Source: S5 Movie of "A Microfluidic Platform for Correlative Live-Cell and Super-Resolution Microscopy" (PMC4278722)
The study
The authors build a PDMS microfluidic chip with automated fluid delivery, so that adherent mammalian cells can be filmed live, then fixed, immunostained and imaged by STORM on the same microscope. They use it to compare how individual mitochondria behave in life with their size and protein distribution after fixation.

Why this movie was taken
It is one of three short example clips, each centred on one mitochondrion whose path was tracked. The cells are BS-C-1 (African green monkey kidney); whether this one is wild type or the stable GFP-tubulin line is not stated. Mitochondria are labelled with MitoTracker Orange (bright on dark, single grey panel) and filmed by widefield epifluorescence, 100x oil objective, at 37°C in growth medium. No drug treatment is mentioned. The mitochondrion of interest is at the centre of the frame; others are nearby. Live imaging was at 10 or 20 frames per second (which one here is not stated); playback is sped up 8 times. No scale bar or clock; the camera pixel is 0.157 µm in the sample, so the 40-pixel field is about 6 µm wide if not resized.

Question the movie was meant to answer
How, if at all, do the position and shape of the central mitochondrion change over time?

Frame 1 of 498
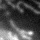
This is a thin region of a living BS-C-1 cell, where mitochondria form tubules and short fragments that take up MitoTracker Orange, a cationic dye drawn in by the voltage across the inner membrane. Staining therefore suggests these organelles were energised when loaded, although differences in brightness also reflect thickness, overlap and focus. In mammalian cells generally, kinesin-1 and dynein carry mitochondria along microtubules through Miro/TRAK adaptors, while actin and other tethers hold them in place, and fusion and fission remodel them. Many spend most of their time nearly still, jiggling or bending. The movie asks which of these behaviours one tracked mitochondrion shows.

At the start, a long tubule bends back on itself in a tight hook and ends in a blunt free tip, showing how flexible the organelle is. Opposite it, a slender, curved tubule runs into a crowded, brighter cluster that includes a compact, intense body, either a rounded mitochondrion or a tubule end seen edge-on. A small, rounded mitochondrion lies faintly beyond the curved tubule's free end, probably out of focus. The cytoplasm at the centre holds no distinct mitochondrion yet, so the tracked organelle may be this small body or one of the two tubules; its path should settle this. One still frame cannot reveal motion, fusion or fission.

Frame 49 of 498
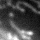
The small, rounded mitochondrion begins to move into the open cytoplasm between the hooked and curved tubules, making it a strong candidate for the tracked organelle. It barely moves for about the first half of the interval, then advances fairly steadily, ending about 0.6 µm from where it began. A pause followed by persistent motion fits a motor pulling it along a microtubule, perhaps after release from a tether, but so short a run could also be drift or drag from a neighbour. It brightens as it goes, probably because it is rising into focus, so this need not mean a higher membrane potential.

The hooked tubule only flexes, its free tip swinging sideways by a fraction of a micrometre while its bend persists. The curved tubule holds its position, so the whole region is not shifting together. A gap still separates it from the moving body, with no sign of fusion.

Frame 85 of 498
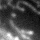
The small mitochondrion keeps moving into the open cytoplasm, but haltingly: it advances, slips back by just over 0.1 µm midway, then moves forward again, for a net gain of about 0.4 µm. If every camera frame was kept, that averages roughly 0.1–0.2 µm/s, slower than the 0.25–1 µm/s of fast axonal runs (PMC8077471). Motors working against a tether, crowded cytoplasm or opposing motors could explain this. The setback is less than one camera pixel, though, so jiggling could account for it.

The organelle dims and spreads during the setback, then ends brighter and very slightly oval, its long axis oblique to its path. It has probably tilted or changed depth, showing more of its length; a pull at its front would be expected to stretch it along the path instead.

The hooked tubule's tip and the bright compact body barely shift, so this displacement is the organelle's own. A gap still separates it from the curved tubule's free end, so they have not visibly fused.

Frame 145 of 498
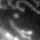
The small mitochondrion continues deeper into the open cytoplasm in the same direction, gaining another 0.4 µm or so but taking longer over it. It creeps forward by about 0.3 µm through the first half, drifts back by about 0.2 µm, then recovers and ends roughly 0.3 µm ahead of its lowest point. The setback exceeds a camera pixel and lasts nearly 20 frames, so it is a real reversal, although the bright cluster also shifts the same way by under 0.1 µm, which could account for part of it. Stalls and a step back within a consistent overall heading suggest intermittent motor pulling along one microtubule, interrupted by detachment and recoil on a tether, or by opposing motors; the track itself is not labelled.

The organelle again dims and spreads as it slips back, then sharpens as it advances, so it probably changes depth or tilt with each slip. It otherwise stays a faintly oval, compact body, with no steady stretching.

The hooked tubule's tip stays put, and the cluster's small shift is not in the direction of the advance, so general drift cannot explain the gain. The organelle's distance from the curved tubule's free end is widening, making fusion there less likely.

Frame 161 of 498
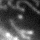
The small mitochondrion now makes its first sustained run, covering about 0.7 µm in only 16 frames with no visible setback, several times faster than its earlier creeping. If every camera frame was kept, it averages roughly 0.4–0.9 µm/s, within the range of motor-driven mitochondrial transport in other mammalian cells. The smooth path along its earlier heading strengthens the case for a microtubule motor and makes random jiggling unlikely. Probably a tether or opposing motor let go, or more motors engaged; which motor is pulling cannot be told without knowing the microtubule's polarity. The run brings it to the centre, strongly supporting it as the tracked organelle.

It stays compact and roughly round as it speeds up, so the pull does not visibly stretch it. The hooked tubule's tip and the bright compact body hardly move, ruling out bulk drift as the cause. A dark gap still separates the organelle from the hooked tubule's tip, with no sign of contact or fusion.

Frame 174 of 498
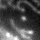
The small mitochondrion keeps running without a visible stall, gaining another 0.6 µm or so in 13 frames at nearly constant pace along much the same heading. If every camera frame was kept, that is about 0.5–0.9 µm/s, matching the previous run. Together the two stretches cover roughly 1.3 µm, which makes processive motor transport along one microtubule the best explanation. The lack of slowing suggests that no tether or opposing motor is holding it back for now.

The organelle changes from nearly round to slightly oval, its long axis roughly along its path. Pulling from its leading end could align or stretch it, but the change is close to the blur limit, and a small tilt would look the same.

It passes the hooked tubule's tip without touching it, so proximity alone has not led to docking or fusion. That tip and the bright compact body stay nearly in place, while the curved tubule's free end only flexes slightly.

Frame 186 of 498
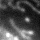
The small mitochondrion is still being carried steadily, gaining another 0.6 µm or so in 12 frames with no clear stall or reversal. If every camera frame was kept, that is about 0.5–1 µm/s, essentially the pace of the last two stretches. Together the three cover nearly 2 µm in roughly 2–4 s, so the engaged motors are probably winning without much opposition, and the organelle has now moved past the centre, away from the hooked tubule's tip.

The mitochondrion remains a short oval and keeps the same orientation as before, its long axis some 15° off its direction of travel. It is therefore carried without tumbling, which fits attachment to its track at more than one point or by motors set off-centre. The constant shape gives no sign that the pull is stretching it further, though blur limits how finely this can be read.

The hooked tubule's tip stays in place and the bright compact body shifts by less than a camera pixel. A narrow stalk links that body to the cluster, which favours a tubule end over a separate rounded mitochondrion.

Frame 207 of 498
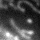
The small mitochondrion slows but does not stop. It gains about 0.4 µm over 21 frames, less than half the pace of the previous three stretches. Most of the slowing comes in the first half, when it creeps by under 0.2 µm; it then speeds up to over half its earlier pace, with no reversal. If every camera frame was kept, it averages roughly 0.2–0.4 µm/s. The fast run has therefore given way to more hindered transport, which weakens the earlier suggestion that motors were winning with little opposition. Possible causes include fewer engaged motors, opposing motors, a tether or an obstacle, and these frames cannot separate them.

As it picks up again, its path bends by nearly 20° toward the bright tubule end. The underlying track may curve there, or the organelle may have moved onto another. It stays a compact oval with the orientation it held during the fast run, so it is the path that turns while the organelle does not. It remains well clear of the bright tubule end and shows no fusion or fission. The hooked tubule's bend smooths slightly while its tip stays nearly in place, a local flexing separate from the transport.

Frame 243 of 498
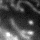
The small mitochondrion slows further and nearly stops. It gains about 0.3 µm over 36 frames, some two-thirds of it in an early step within about nine frames, then stays put within less than a camera pixel before creeping about 0.1 µm forward. Both movements follow the bent heading, some 25° off the fast run and toward the bright tubule end. If every camera frame was kept, it averages only about 0.1–0.2 µm/s, back to its pace before the fast run. Motors may have partly detached, or a tether or opposing motors may be holding it; the lack of a clear reversal means nothing shows a switch in motor direction. It remains a compact oval, separate from the bright tubule end.

The hooked tubule reshapes more: its bend sharpens into a corner against the neighbouring tubule, and its tip retracts by just over 0.1 µm, becoming a brighter bead joined to the bend by a dimmer stretch. The dim stretch could be a constriction or just a tilt out of focus, so fission is not shown. The corner and neighbour now merge, which could be overlap, contact or fusion.

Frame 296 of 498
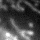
The small mitochondrion stalls for most of this interval, then abruptly moves again, covering about 0.35 µm in the last nine or so frames. If every camera frame was kept, that is roughly 0.4–0.8 µm/s, near its fast-run pace. The step heads toward the bright tubule end, turning some 40° further than the bend in its path had already taken it. The organelle's long axis, steady since the fast run, swings round by about 30° as it turns and ends nearer the new heading. Reorientation with the path fits a body following a sharp bend in its track or passing onto a crossing microtubule, though recoil on a tether could also explain so short a step. A dark gap still separates the two, so no fusion is shown.

The organelle dims steadily even before it moves sideways, probably because it is changing depth during the apparent stall. Neighbours dim much less, making bleaching alone unlikely, but a loss of membrane potential cannot be excluded.

The dim stretch behind the hooked tubule's tip fills in, reopens shortly before the small organelle steps, then fills again. Such coming and going favours tilt or focus over a constriction. The tip, corner and neighbour end up looking continuous, though overlap could still mimic fusion.

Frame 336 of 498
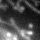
The small mitochondrion's new run is short-lived: it takes one more step of about 0.15 µm toward the bright tubule end, then stays within less than a camera pixel for the remaining frames. So brief a move fits a short motor pull or recoil on a tether, and does not establish a switch to another microtubule. A dark gap remains, with no sign of fusion.

Elsewhere, a thin mitochondrial tubule enters beside the curved tubule and appears to lengthen toward it, by over 1 µm in about 20 frames. If every camera frame was kept, that is roughly 0.5–1.2 µm/s, fast enough to suggest a motor pulling its tip, although tilting into focus could look similar. By the end it meets the curved tubule's side, which looks broader there; this may be overlap, contact or early fusion.

The hooked tubule compacts as its corner shifts about 0.4 µm toward its tip. The tip broadens into a two-lobed mass, probably curling or folding.

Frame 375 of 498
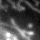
The small mitochondrion stays parked beside the bright tubule end, its position shifting by less than a camera pixel over 39 frames. The brief sideways step has therefore not become another run, so the motors are probably disengaged, balanced or held by a tether. The organelle rounds and dims slightly, consistent with a change in tilt or depth.

The thin tubule is the more active neighbour. Its leading front does not stop at the curved tubule but continues along it, covering about 1 µm toward the cluster in some 20 frames, mostly in the first half. If every camera frame was kept, that is roughly 0.5–1 µm/s, close to its pace before contact. The stretch it passes stays brighter afterwards and the two form a clear fork, so the thin tubule probably now lies alongside the curved one. An unbroken advance favours a tip drawn by a motor along a shared microtubule, as in the kinesin-driven mitochondrial tubulation described in COS-7 cells (PMC7478960), over the early fusion suggested before. A fused junction can also slide, however, and one dye cannot show whether their contents mix.

The curved tubule's free end slims behind the front. The hooked tubule's folded tip loosens a little, showing that the compaction was partly reversible bending.

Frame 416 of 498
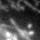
The small mitochondrion stays parked, shifting by less than a camera pixel over another 41 frames, so the motors have still not restarted sustained transport. It changes from round to a tilted oval and then brightens, without bleaching or progressive dimming. This reversal of its earlier dimming favours changes in tilt or depth over a lasting loss of membrane potential. A dark gap still separates it from the bright tubule end.

The fork beside it holds: the thin tubule still runs up to the curved tubule at the end of the interval, its contrast there as strong as when it arrived. The whole thin tubule shifts sideways by about 0.2–0.3 µm toward the cluster, so the meeting point slides down the curved tubule, whose free end straightens into a smooth rod. A contact that lasts while both partners move fits physical linkage, fusion or travel on a shared track, and one dye cannot separate these.

Nearer the cluster, signal spreads and fills the notch beside the bright end's stalk. The thin tubule's leading part may have pushed in there, or overlapping tubules may have shifted depth; fusion or detachment of the end is not shown.

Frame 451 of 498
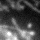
The small mitochondrion remains parked, moving by less than a camera pixel over another 35 frames and keeping its tilted oval shape. Since its last small step it has stayed put for well over 100 frames, so a lasting hold by a tether, or motors that are disengaged or balanced, is more likely than a brief pause. A gap still separates it from the bright tubule end.

The curved tubule's free end swings sideways by about 0.3 µm, mostly gradually, and the straight rod becomes gently bent. Its base moves less, so this is local flexing rather than transport, perhaps driven by cytoskeletal forces or a pull where the thin tubule meets it. The thin tubule stays visible right up to the bend, dimming only in its last part before contact. Partial dimming of a link that persists suggests a small change in depth, so neither withdrawal nor fission is shown, and contact and fusion remain indistinguishable.

The bright end again shows a thin stalk to the cluster, which argues against its having detached.

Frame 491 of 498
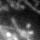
The small mitochondrion makes no new run, but it drifts about 0.2 µm toward the curved tubule, mostly in the second half of the interval. The bright tubule end shifts by a similar amount, also toward the curved tubule, though at an angle to the organelle's drift so that the two draw slightly closer. The curved tubule's free end and the hooked tubule's tip do not follow. This suggests local rather than whole-field movement, such as a loosely shared cytoskeletal attachment or cytoplasm creeping around both, though two independent drifts could look the same. It fits an organelle held to its surroundings better than renewed motor transport, although the shift is only a little over one camera pixel.

The mitochondrion stays a tilted oval. The narrowed gap from the bright end holds faint haze, but blur could account for this, so fusion is not shown.

The curved tubule's bend sharpens midway and then relaxes as its free end swings back, supporting elastic, reversible flexing. The thin tubule still reaches the bend; its contrast there wavers but never disappears, so the contact outlasts the flexing without showing whether it is a fused junction.

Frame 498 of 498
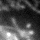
The small mitochondrion ends the movie parked, moving by less than half a camera pixel over these last seven frames, so motor transport has not restarted. The previous drift toward the curved tubule does not continue, which makes slow creep or tethered jiggling more likely than the beginning of a run.

The thin tubule still meets the curved tubule at its bend, a little more clearly than at the start of the interval, while the curved tubule looks at most slightly dimmer beside the meeting point. Changes this small and brief are within their usual wavering and probably reflect tilt between two tubules at different depths. Neither fission nor fusion is shown.

Over the whole movie, the tracked mitochondrion crept haltingly, ran for about 2 µm at a pace consistent with microtubule motors, slowed as its path bent, stepped sharply aside and stayed put. It remained compact throughout, and its oval-to-round changes are better explained by tilt and focus than by lasting remodelling. Transport was therefore intermittent. Its neighbours mainly flexed, apart from one thin tubule that grew in beside the curved one.

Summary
Mitochondria in this thin region of a living BS-C-1 cell form a mix of tubules and small bodies. In other mammalian cells, kinesin and dynein move them along microtubules, while tethers and opposing motors hold them. The small tracked mitochondrion behaves as if it alternates between these states. It crept haltingly about 1.4 µm (frames 1–145), with one setback of 0.2 µm, ran about 1.9 µm nearly straight (145–186), then slowed as its path bent (186–243). It stalled, stepped about 0.5 µm sharply aside (around 285–301), and stayed almost parked, drifting about 0.3 µm by frame 498. If every camera frame was kept, the movie lasts 25–50 s and the run about 0.5–0.9 µm/s, within the 0.25–1 µm/s of fast axonal transport (PMC8077471). Neither motors nor microtubules are labelled, so the mechanism is inferred.

Its larger neighbours mostly bent in place: the curved tubule swung its free end and the hooked tubule folded. One thin tubule extended to the curved tubule (about 315–335), continued along it toward the cluster (to about 361) and stayed in contact to the end. No fusion or fission was established.

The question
The central mitochondrion moved a net distance of about 3.8 µm, intermittently, along a path that bent and then turned, and stayed a compact body throughout. The movie answers clearly for position: frames 1, 161 and 243 show it crossing open cytoplasm, 375 shows it after the turn, and 498 shows it parked nearby. By the same measure, the study's static example stayed within about 0.03 µm and its slow example within about 0.4 µm. The movie answers only partly for shape. The organelle was a short oval of constant orientation through the fast run and the slowing, swung its long axis at the turn, looked round around 315–375 and was oval again from about 385. These changes are near the blur limit and often go with changes in brightness, so tilt or depth explains them as well as deformation. Speeds stay uncertain twofold because the frame rate is not stated. Its identity as the tracked organelle is inferred from its path through the centre.

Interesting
1. The mitochondrion nearly stopped for almost 200 frames beside a bright tubule end without visible fusion. This could reflect a tether or a microtubule crossing; the turn just before it, with the organelle's axis swinging too, fits a bend or crossing in the track. The stop is clear, its cause unknown. Two-colour imaging with labelled microtubules, then with syntaphilin or Miro perturbed, could test this.

2. The thin tubule lengthened by about 1.3 µm in 20 frames, and its front then ran about 1 µm along the curved tubule at a similar pace (342–361). The signal arrived point by point, and the contact stayed visible afterwards. A motor may pull its tip along a shared track, like the kinesin-driven tubulation seen in COS-7 cells (PMC7478960). Confidence in the extension is fairly high, in its cause moderate. Fast volumetric imaging would exclude tilting, and a photoactivatable matrix protein would show whether contents mix.

3. The small mitochondrion and the bright end both shifted toward the curved tubule by 0.15–0.2 µm (451–491) while other tubules did not, although their directions differed. They may share a cytoskeletal or ER attachment. Confidence is low, because this is about one pixel and could be coincidence. Correlating longer tracks of organelle pairs, with and without actin or ER disruption, could test it.

